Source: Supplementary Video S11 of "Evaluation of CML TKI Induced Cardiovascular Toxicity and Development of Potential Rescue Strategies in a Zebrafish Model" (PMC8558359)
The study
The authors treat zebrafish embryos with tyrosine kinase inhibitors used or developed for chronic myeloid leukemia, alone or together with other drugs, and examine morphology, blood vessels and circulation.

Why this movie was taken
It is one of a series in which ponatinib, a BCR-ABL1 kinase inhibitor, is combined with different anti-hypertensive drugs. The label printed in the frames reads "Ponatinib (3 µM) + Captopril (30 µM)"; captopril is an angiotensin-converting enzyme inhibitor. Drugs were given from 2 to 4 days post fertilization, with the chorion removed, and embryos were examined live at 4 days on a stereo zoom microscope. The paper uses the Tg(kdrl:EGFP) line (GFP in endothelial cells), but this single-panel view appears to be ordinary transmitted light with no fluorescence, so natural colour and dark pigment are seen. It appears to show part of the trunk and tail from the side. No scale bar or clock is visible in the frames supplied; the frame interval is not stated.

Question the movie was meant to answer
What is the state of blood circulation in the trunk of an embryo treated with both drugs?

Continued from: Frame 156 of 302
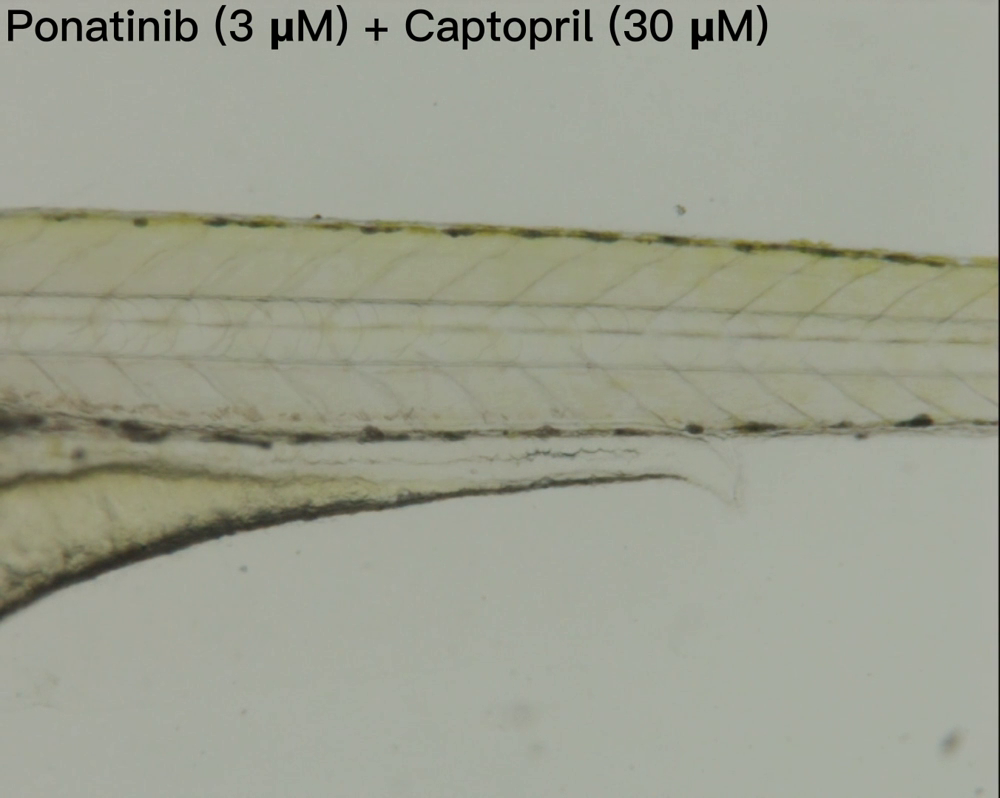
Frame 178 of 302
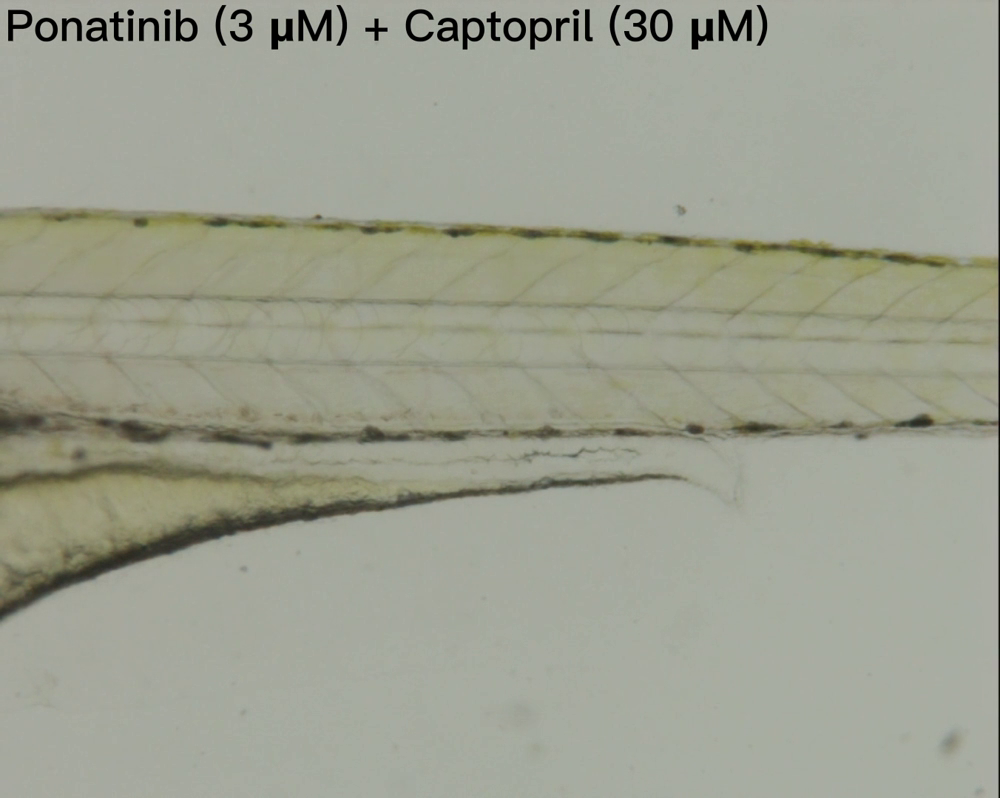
Erythrocytes continue their slow headward drain in the posterior cardinal vein, moving about one-sixth of a muscle segment near the trunk and about half a cell length over the yolk extension. The changed spacing comes from cells nearer the heart travelling faster than those behind, and from cells added where intersegmental veins join.

The fifth intersegmental vessel keeps sending cells down into the vein over the yolk extension, which can resupply this stretch even though almost nothing arrives from the tail. The sixth continues to carry cells up from the aorta, and the third still drains ventrally.

The trunk circuit is therefore perfused through several segments, but with few cells and little speed. In the aorta, cells advance between the fourth and sixth vessels and then leave by the side branches, while the stretch behind the sixth stands nearly still.

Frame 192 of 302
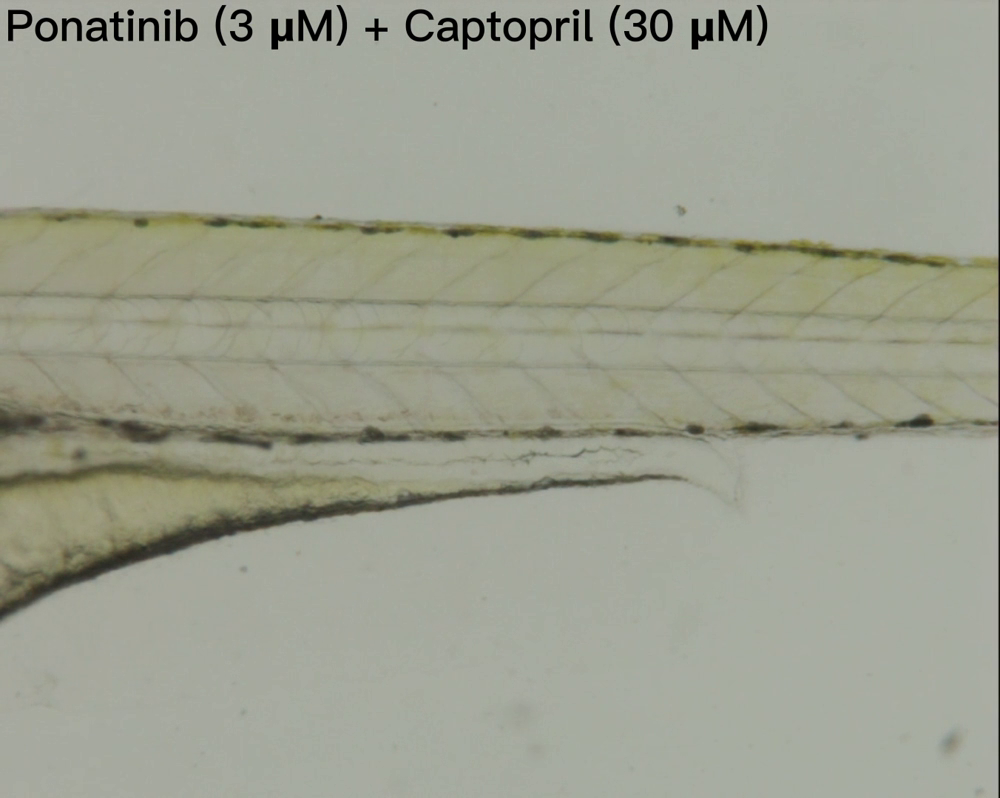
Erythrocytes creep headward in the posterior cardinal vein, and the compact clump above the thick part of the yolk creeps with them. It advances by less than half a cell length in this interval, the same pace as its neighbours, so it is a cluster carried in slow plasma and not cells stuck to the wall or pigment. Nearer the trunk the cells move about a tenth of a segment.

The clump lies just on the heart side of the third intersegmental vein, so blood joining there probably packs cells together, though the join itself is not resolved.

Cells still rise through the second and sixth intersegmental vessels and descend through the fifth. The trunk segments therefore receive some blood, and the slow clump marks low flow rather than blockage.

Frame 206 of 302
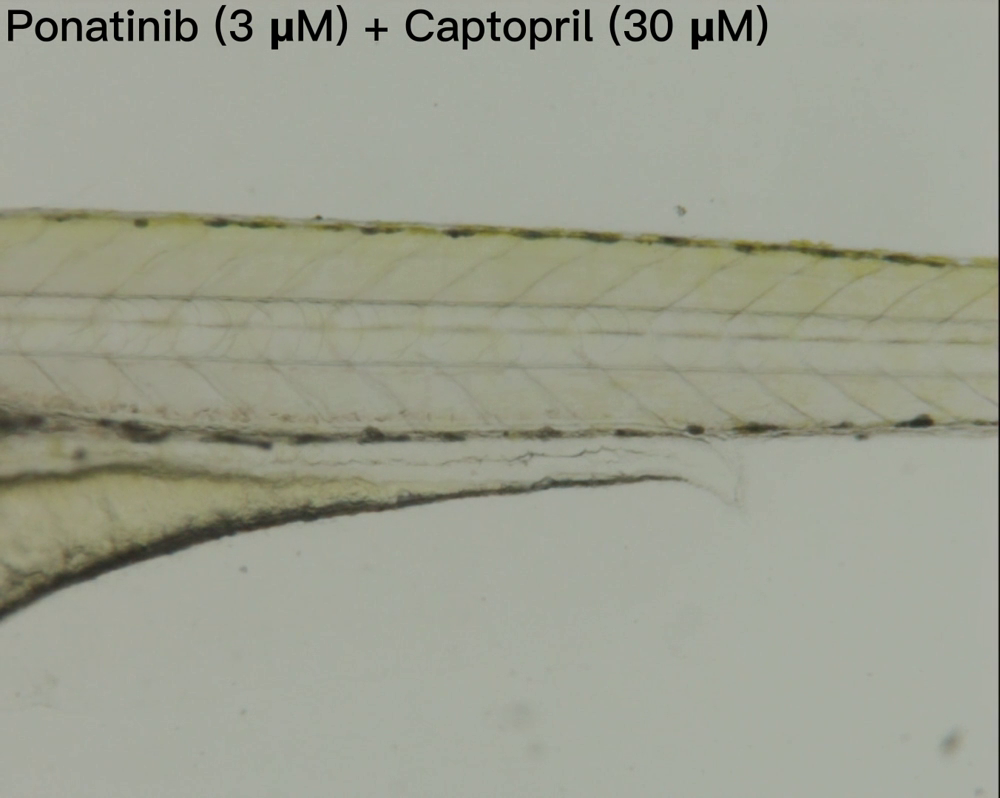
Flow through the mid-trunk intersegmental vessels is weakening while the posterior pair keeps going. Erythrocytes that had been descending the third vessel and climbing the fourth now slow markedly. In the fifth and sixth they continue down and up respectively, so blood appears to be shifting from one pair of branches to the next.

In the posterior cardinal vein the row still creeps headward, by somewhat less than a tenth of a segment near the trunk and by about a third of a cell length over the yolk extension. The cells stay in order, and the compact clump seen before is loosening as it moves along.

A change in resistance or in pressure between neighbouring vessels could redirect blood in this way, since red cells in a thinly filled network can easily favour one branch. Nothing in the trunk shows which of these causes acts.

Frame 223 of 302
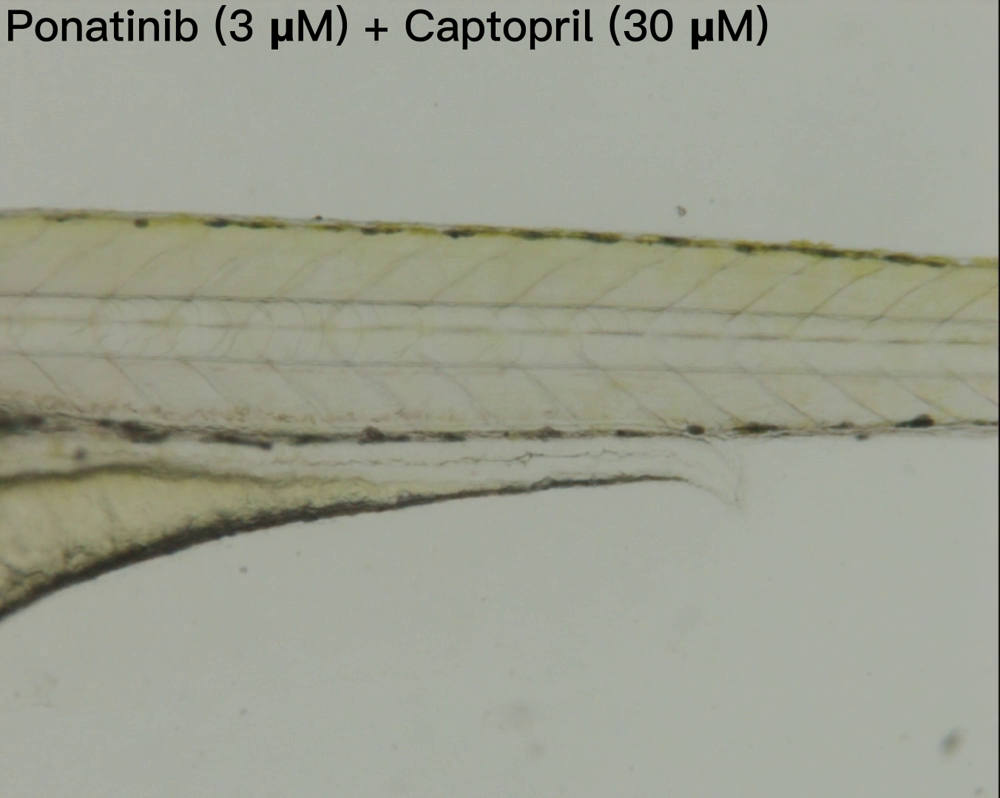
Erythrocytes in the posterior cardinal vein keep draining slowly headward, by about a tenth of a muscle segment near the trunk and less than half a cell length over the yolk extension. No group reverses, so the regrouping seen here is the normal drift of a slow, ordered row.

The fourth intersegmental vessel now shows no clear movement, and cells in the third have slowed to a crawl. The fifth continues to carry cells down to the vein at a clearly faster pace, and the sixth still takes them up from the aorta. Perfusion is therefore uneven between neighbouring segments, and it has moved tailward by about two segments.

Aortic cells between the second and sixth vessels still advance toward the tail. The heart is evidently still pushing blood into the trunk, but the few cells it sends are shared unequally among the side branches.

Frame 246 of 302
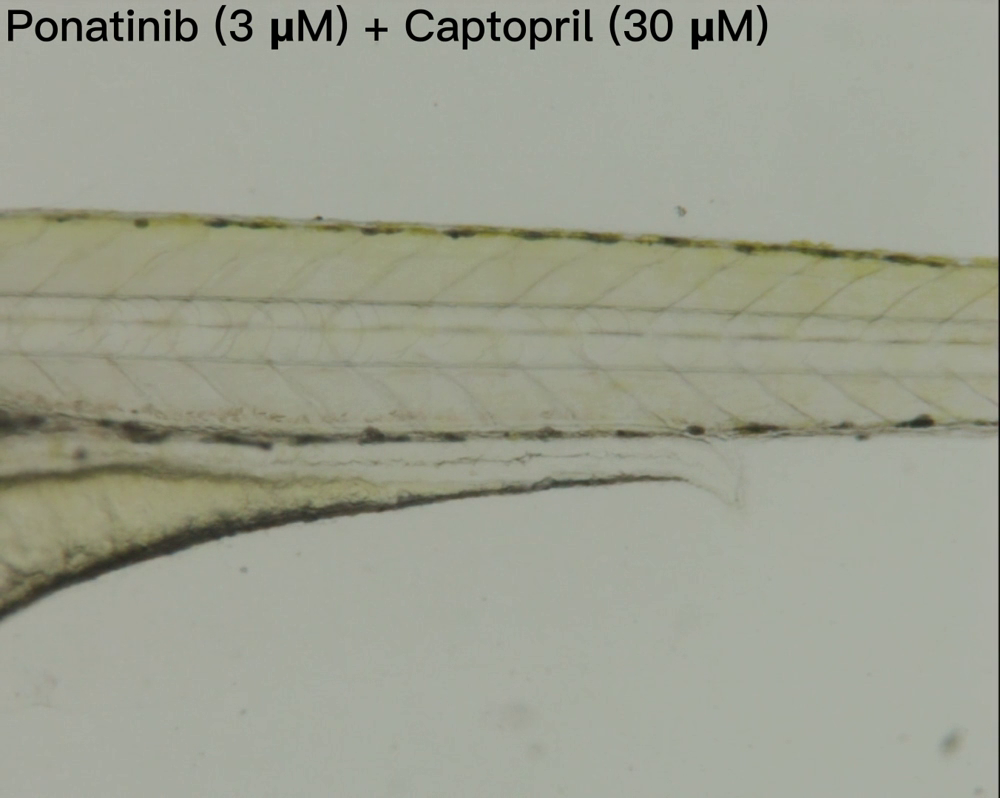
Erythrocytes in the posterior cardinal vein continue headward, by almost a fifth of a segment near the trunk and about half a cell length over the yolk extension. The small cluster near the start of the yolk extension loosens as it travels, because cells closer to the heart pull ahead of those behind.

The aorta shows some of its clearest traffic here. Trains of cells pass the third and fourth intersegmental vessels and advance toward the sixth, and the long-still stretch behind the sixth begins to move tailward again. The fifth vessel returns cells to the vein while the third stays slow and the fourth nearly still.

The aortic supply has therefore not failed, and the slow middle vessels are probably bypassed by pressure differences within the network. Red cells remain few, and the vein near the vent is almost empty.

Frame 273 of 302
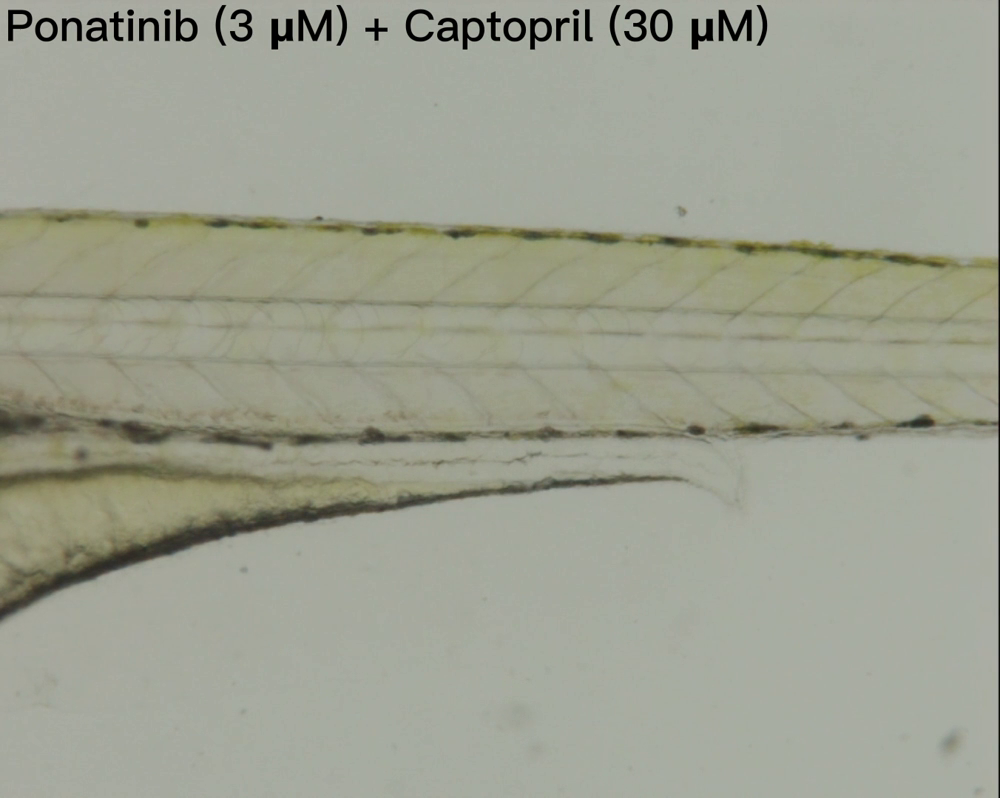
Blood is again reaching the seventh intersegmental vessel, above the posterior yolk extension. The aortic stretch leading to it creeps tailward, and a cell turns up into the vessel, as one did near frame 80. The most posterior perfused branch is therefore fed only intermittently.

In the posterior cardinal vein, cells near the trunk advance headward by about a fifth of a muscle segment and those over the yolk extension by about half a cell length. The groups that seem to separate are the same ordered row, stretched because its leading cells travel faster.

The fifth and sixth vessels still carry cells down and up, and the third only crawls. Past the seventh vessel few cells are visible in either axial vessel. Circulation is thus maintained, but slow, sparse and unevenly shared among segments.

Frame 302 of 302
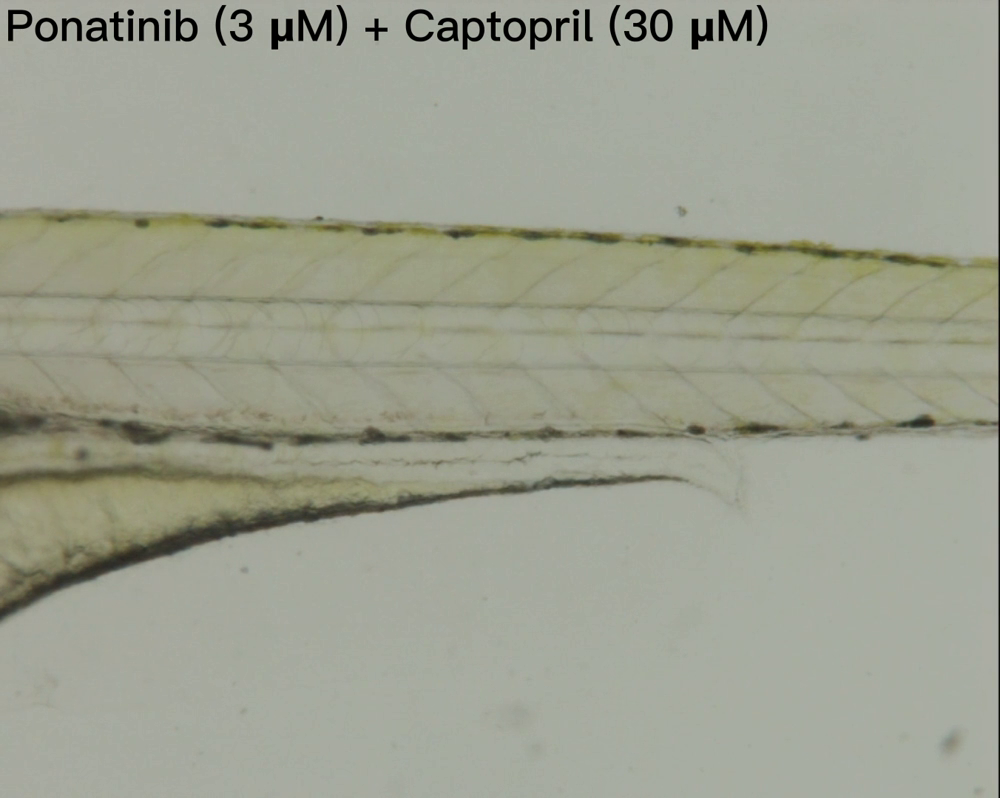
Erythrocytes are still draining headward in the posterior cardinal vein as the recording ends, by about a fifth of a segment near the trunk in this interval and very little over the yolk extension. Across the whole movie the vein moves about two muscle segments' worth of blood near the trunk, but under one over the yolk extension. It never reverses apart from slight recoil between the rhythmic steps.

The last frames show the loop still working. A few aortic cells now pass just beyond the seventh intersegmental vessel, the fifth and sixth carry cells, and the third remains slow.

Circulation in this embryo is continuous but weak, with few cells and almost none near the vent. In the companion recording of an embryo given ponatinib alone, red cells stay in place, so this embryo does better than that one. One embryo of each kind cannot show that captopril made the difference, and the heart is not in view.

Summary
The heart, out of view, drives erythrocytes tailward in the dorsal aorta and back through the posterior cardinal vein, with intersegmental vessels (ISVs) linking the two. Haemoglobin makes the cells visible without a label. The interval is not stated, so I give frame numbers.

Throughout frames 1–302, erythrocytes in the cardinal vein move headward in an ordered row, while melanophores and myosepta stay still. Near the trunk the row advances about two muscle segments in all, over the yolk extension less than one. It is fastest around 15–63 and slower later. It advances in steps about 15 frames apart with slight recoil, probably heartbeats. Aortic cells move tailward and leave by the ISVs, which carry blood up (arterial) or down (venous). The fifth and sixth ISVs back from the trunk start to carry cells at about 100–118, and the third and fourth slow after about 200. The seventh is fed only around 70–95 and after 246.

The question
Trunk circulation under ponatinib plus captopril is present, continuous and in the normal direction, but very slow and sparse. The evidence is the ordered headward shift in the vein in every interval, tailward aortic cells, and opposite flow in neighbouring ISVs. Almost no cells reach the vent region.

Two companion recordings at similar magnification give context. In the DMSO embryo, full columns of blood fill both axial vessels, and the vein moves well over ten times faster, if frame rates match. In the ponatinib-only embryo, reddish patches of blood stay in place, with no visible flow. Other work found that ponatinib alone slows blood in zebrafish larvae from 1 ppm and stops it at 2 ppm, with reduced cardiac output at 2.5 ppm (PMC9570146). This embryo therefore lies between arrest and normal flow. That fits partial protection by captopril, but one embryo per group and no view of the heart leave chance variation open. The movie cannot separate weak pumping from few red cells or altered vessel resistance.

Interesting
Blood is redistributed between ISVs while the aorta and vein keep flowing: the fifth and sixth open to cells as the third and fourth later slow. High confidence in the pattern, low in the cause. Red cells may favour one branch in a thinly filled network, or local resistance may change. Imaging kdrl:EGFP vessel calibre together with gata1:DsRed red cells would test this.

Blood turns back into the ISVs before the vent, so the tail gets little. High confidence that few cells pass the seventh ISV, low in why. Low aortic pressure or poorly open caudal vessels could both act. Angiography with an injected dye would show whether plasma reaches where cells do not.

The gut's inner outline above the posterior yolk extension changes from jagged to smoother, mainly between about 150 and 240, while the trunk stays still. The gut wall or its folds may be relaxing or contracting slowly despite poor perfusion. Moderate confidence; swallowed material could contribute. Longer, faster imaging with kymographs would test it.

